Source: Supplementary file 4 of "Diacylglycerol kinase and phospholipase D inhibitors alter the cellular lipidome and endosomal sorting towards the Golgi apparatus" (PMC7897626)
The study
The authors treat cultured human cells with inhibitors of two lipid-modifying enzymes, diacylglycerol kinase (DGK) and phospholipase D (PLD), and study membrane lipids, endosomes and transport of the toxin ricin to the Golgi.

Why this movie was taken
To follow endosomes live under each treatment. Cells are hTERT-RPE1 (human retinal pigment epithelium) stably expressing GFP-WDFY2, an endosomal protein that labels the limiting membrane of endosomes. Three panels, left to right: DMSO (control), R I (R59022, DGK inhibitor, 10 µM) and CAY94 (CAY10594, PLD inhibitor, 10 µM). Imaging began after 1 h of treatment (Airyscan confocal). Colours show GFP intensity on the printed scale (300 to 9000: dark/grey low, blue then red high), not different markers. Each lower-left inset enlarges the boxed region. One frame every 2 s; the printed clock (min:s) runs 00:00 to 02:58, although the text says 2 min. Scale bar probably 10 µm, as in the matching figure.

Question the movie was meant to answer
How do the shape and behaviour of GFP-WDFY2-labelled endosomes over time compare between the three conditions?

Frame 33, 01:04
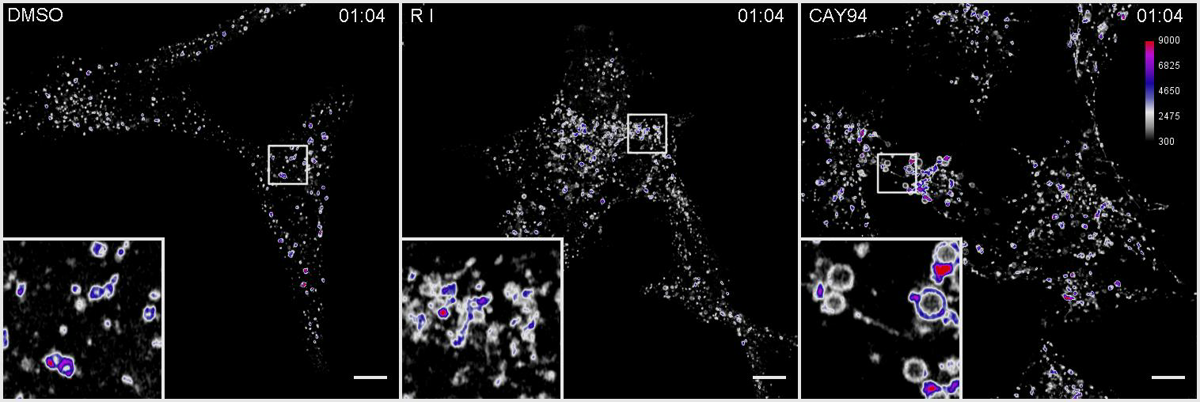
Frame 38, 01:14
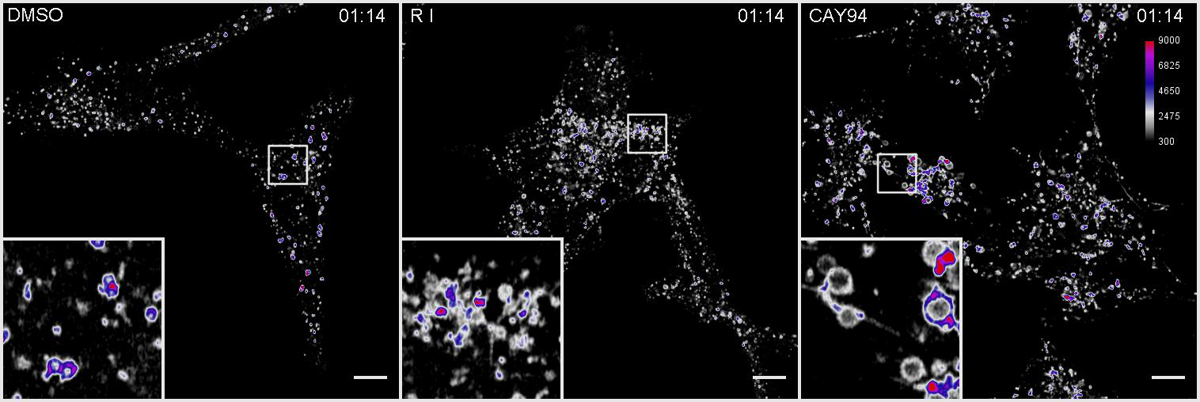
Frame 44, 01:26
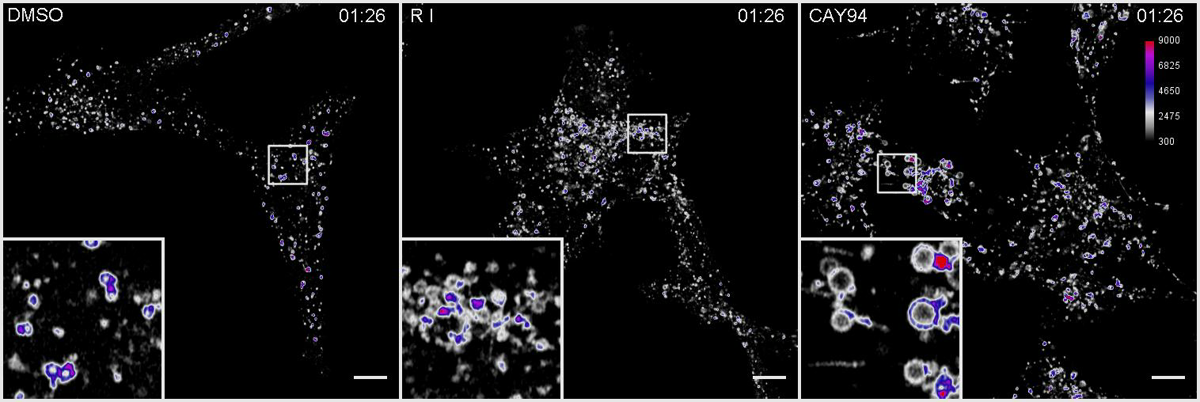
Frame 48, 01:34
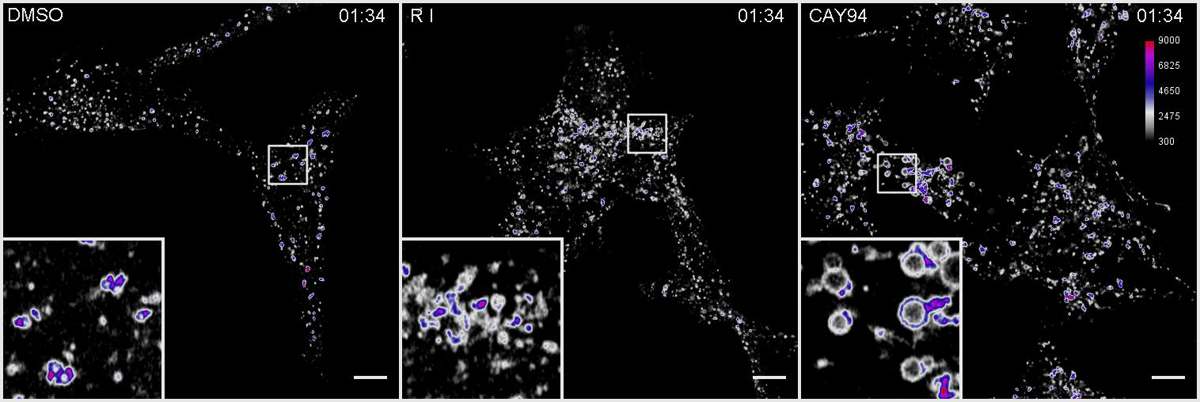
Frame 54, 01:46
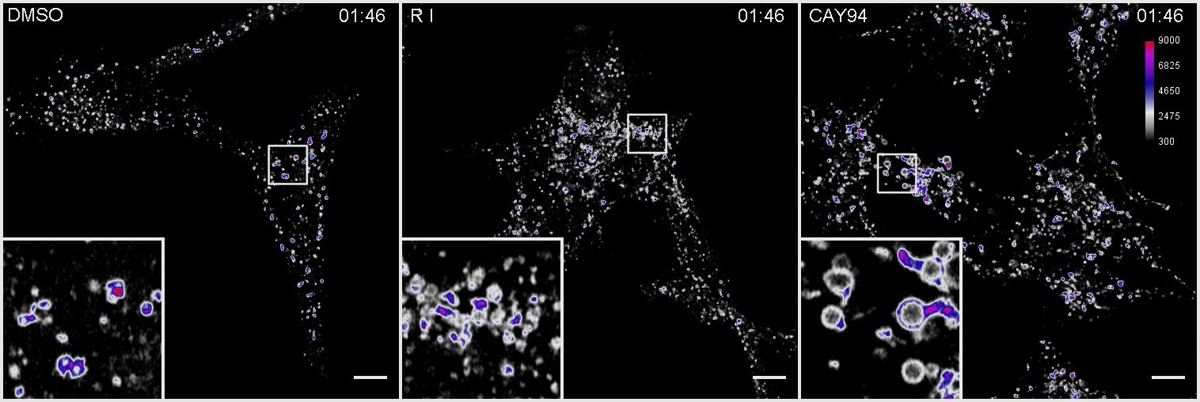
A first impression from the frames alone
Repeated inverse relation between rim WDFY2 and the attached WDFY2-rich mass. Seen: the upper sphere's rim is dim when its attached mass is largest or brightest (about 01:14-01:26, 01:46-02:06, 02:58), and bright when that mass is small, parted or narrow (01:30-01:36, 02:12-02:16, 02:32-02:42). The notes treat these as single events. Taken together they look like several cycles of one pool shared between rim and domain. Inference: WDFY2 or PI3P is locally conserved and switches between dispersed and condensed states, which would also mean the mass is continuous with the sphere, not a docked neighbour.

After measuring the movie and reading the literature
Endosome rim dims slightly beside bright patch
In one drug-swollen endosome the outline tends weakly to dim as an attached bright patch grows and to recover as it shrinks, but the effect is small, depends on how it is measured and was not seen in the neighbouring endosome, so a shared pool of protein switching between the two is not shown.

The bleaching test that would decide this claim cannot be run, and only one sphere is available. In CAY10594-treated cells GFP-WDFY2 endosomes swell, and the upper sphere in the inset carries a bright, shape-changing mass. The first reader proposed that rim and mass repeatedly exchange one conserved pool.

I converted colours to intensity with the printed bar and fitted the sphere in every frame. Of three claimed dim windows, one is clear: at 01:14-01:26 the free rim averages 2438 beside a large mass, against 2914 at 01:30-01:36. At 01:46-02:06 the rim is near its median despite a large mass; the last frame has the dimmest rim but only a middling mass. Over frames 31-90 the correlation is about -0.3, p about 0.10, and it is near zero in 1-30 and 45-84.

A second look went partly the reader's way. In large mass swings over 10 s the rim moved oppositely in 7 of 9, or 8 of 9 with stricter sectors, and removing slow drift gives -0.28 to -0.46 in frames 31-90. The central sphere does not show this. But the largest swings give 3 of 7 or 4 of 7, 20-s swings 3 of 6 or 4 of 6, and many settings were tried. I call this a weak tendency in one sphere.

A fully conserved pool is unlikely on size: losses of 1.3-1.6 million units raise the rim by at most about 250, against an upper-bound expectation of 3000-3500. Fits suggest about 5-11% transfer, an amount my correlation test could miss.

I first favoured focus as the cause. At 38-41 the lumen brightens as the rim dims, and at 90 the ring becomes a filled disc. Yet rim and lumen are unrelated overall, and only 1 of 3 dim runs has a bright lumen. Focus therefore contributes, at most, to the two extremes. Ownership is also unsettled: at 45-46 the mass sits under a second sphere, joined by a thin bridge.

The mass itself is expected. The authors call thick clustered WDFY2 tubules characteristic of this drug, and Fig. 9a shows this very sphere dim beside its mass. WDFY2 is already known to concentrate in curved tubules, leaving the limiting membrane weakly stained.

Seen: a bright mass beside a rim that weakly tends to dim as it grows. Untested: cause, continuity, conservation. The finding is minor and the pool model is not supported.

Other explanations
1. Partial, real exchange of WDFY2-bearing membrane between rim and mass (about 15%). For: 7 of 9 or 8 of 9 opposite swings; drift-removed rho -0.28 to -0.46; absent in the central control. Against: not robust to swing size or duration. A fit through the swings puts about 8% (all) or 11% (frames 31-90) of the mass change into a 450-px rim, 5-8% without events touching 37-44.
2. Fully conserved local pool switching state (about 3%). Against: losing 1,349k-1,588k of mass (73-77, 71-76) raises the rim by 41-248 (untouched) or 18-48 (clean), against about 3000-3500 for full in-plane return; gaining 950k (49-53) changes it by -5 / +199. That prediction is an upper bound: spread over a whole sphere, or to neighbours, would lower it several-fold. Red clipping underestimates mass changes.
3. Mass shared with or passed to neighbouring spheres (about 17%; likely contributor). At 45-46 the red mass lies under a second sphere, joined to the upper sphere's cap by a thin bridge, then fades within 6 s. Identity is uncertain at 35-38 (about 13-px jump). Against: at 51-57 a tail grows from the upper sphere and folds back.
4. Chance or measurement (about 10%). For: many settings, p near 0.1, one sphere. Bleaching and repeated frames are not supported: no identical neighbouring frames, and the left half of the inset goes 2.82, 3.59, 2.93 without steady loss. The mass-disc correlation (-0.57) is built in, since mass pixels are removed from the disc.

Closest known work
PMC6599030 (nearest; opened by keyword): GFP-WDFY2 in RPE1, imaged every 2 s; tubules emerge from WDFY2-rich domains, STORM shows the remaining limiting membrane only weakly stained, and the WDFY2 FYVE domain prefers high curvature. Same: bright tubular domain beside a dim rim. Differs: no PLD inhibitor, and no rim loss and recovery in the passages read. PMC7897626 (source; opened): thick tubule clusters under CAY10594; no intensity time course found. PMC8325962 (opened by keyword): macropinosome tubules seen with a 2xFYVE(WDFY2) probe in RPE1, continuous with the vesicle by tomography. PMC3380866 (search abstract only, not opened): actin and WASH domains. Left as new: only a weak, unproven rim-mass trade-off in one sphere.

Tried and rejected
My first reading, that the inverse relation vanishes outside one episode and that focus explains the dimming, was too strong: swing counts and drift removal show a weak tendency elsewhere, and lumen does not track the rim. Side opposite the mass gives +0.17, because neighbours and a second bright flank touch it. Frame-to-frame changes: -0.14 to -0.18, n.s.. Lags: -0.27 to -0.34 when mass leads by 0-12 s, treated as drift-prone. Central rim vs upper mass: about +0.07 to +0.36 in frames 31-90. Central sphere dims at 21-24 with a small mass (154 falling to 93 px in 19-23), showing dimming without a large mass. Power without 37-44 and 85-90: 93% at 10% transfer, 53% at 5%, 31% at 3%, false positives 8.5%, so the fitted 5-8% could be missed. Bright loss and dim gain in the corner (42-48: -1405k, +861k) are partly automatic from the threshold. Searches on FYVE exchange, subdomain coalescence and PIKfyve gave no closer case.

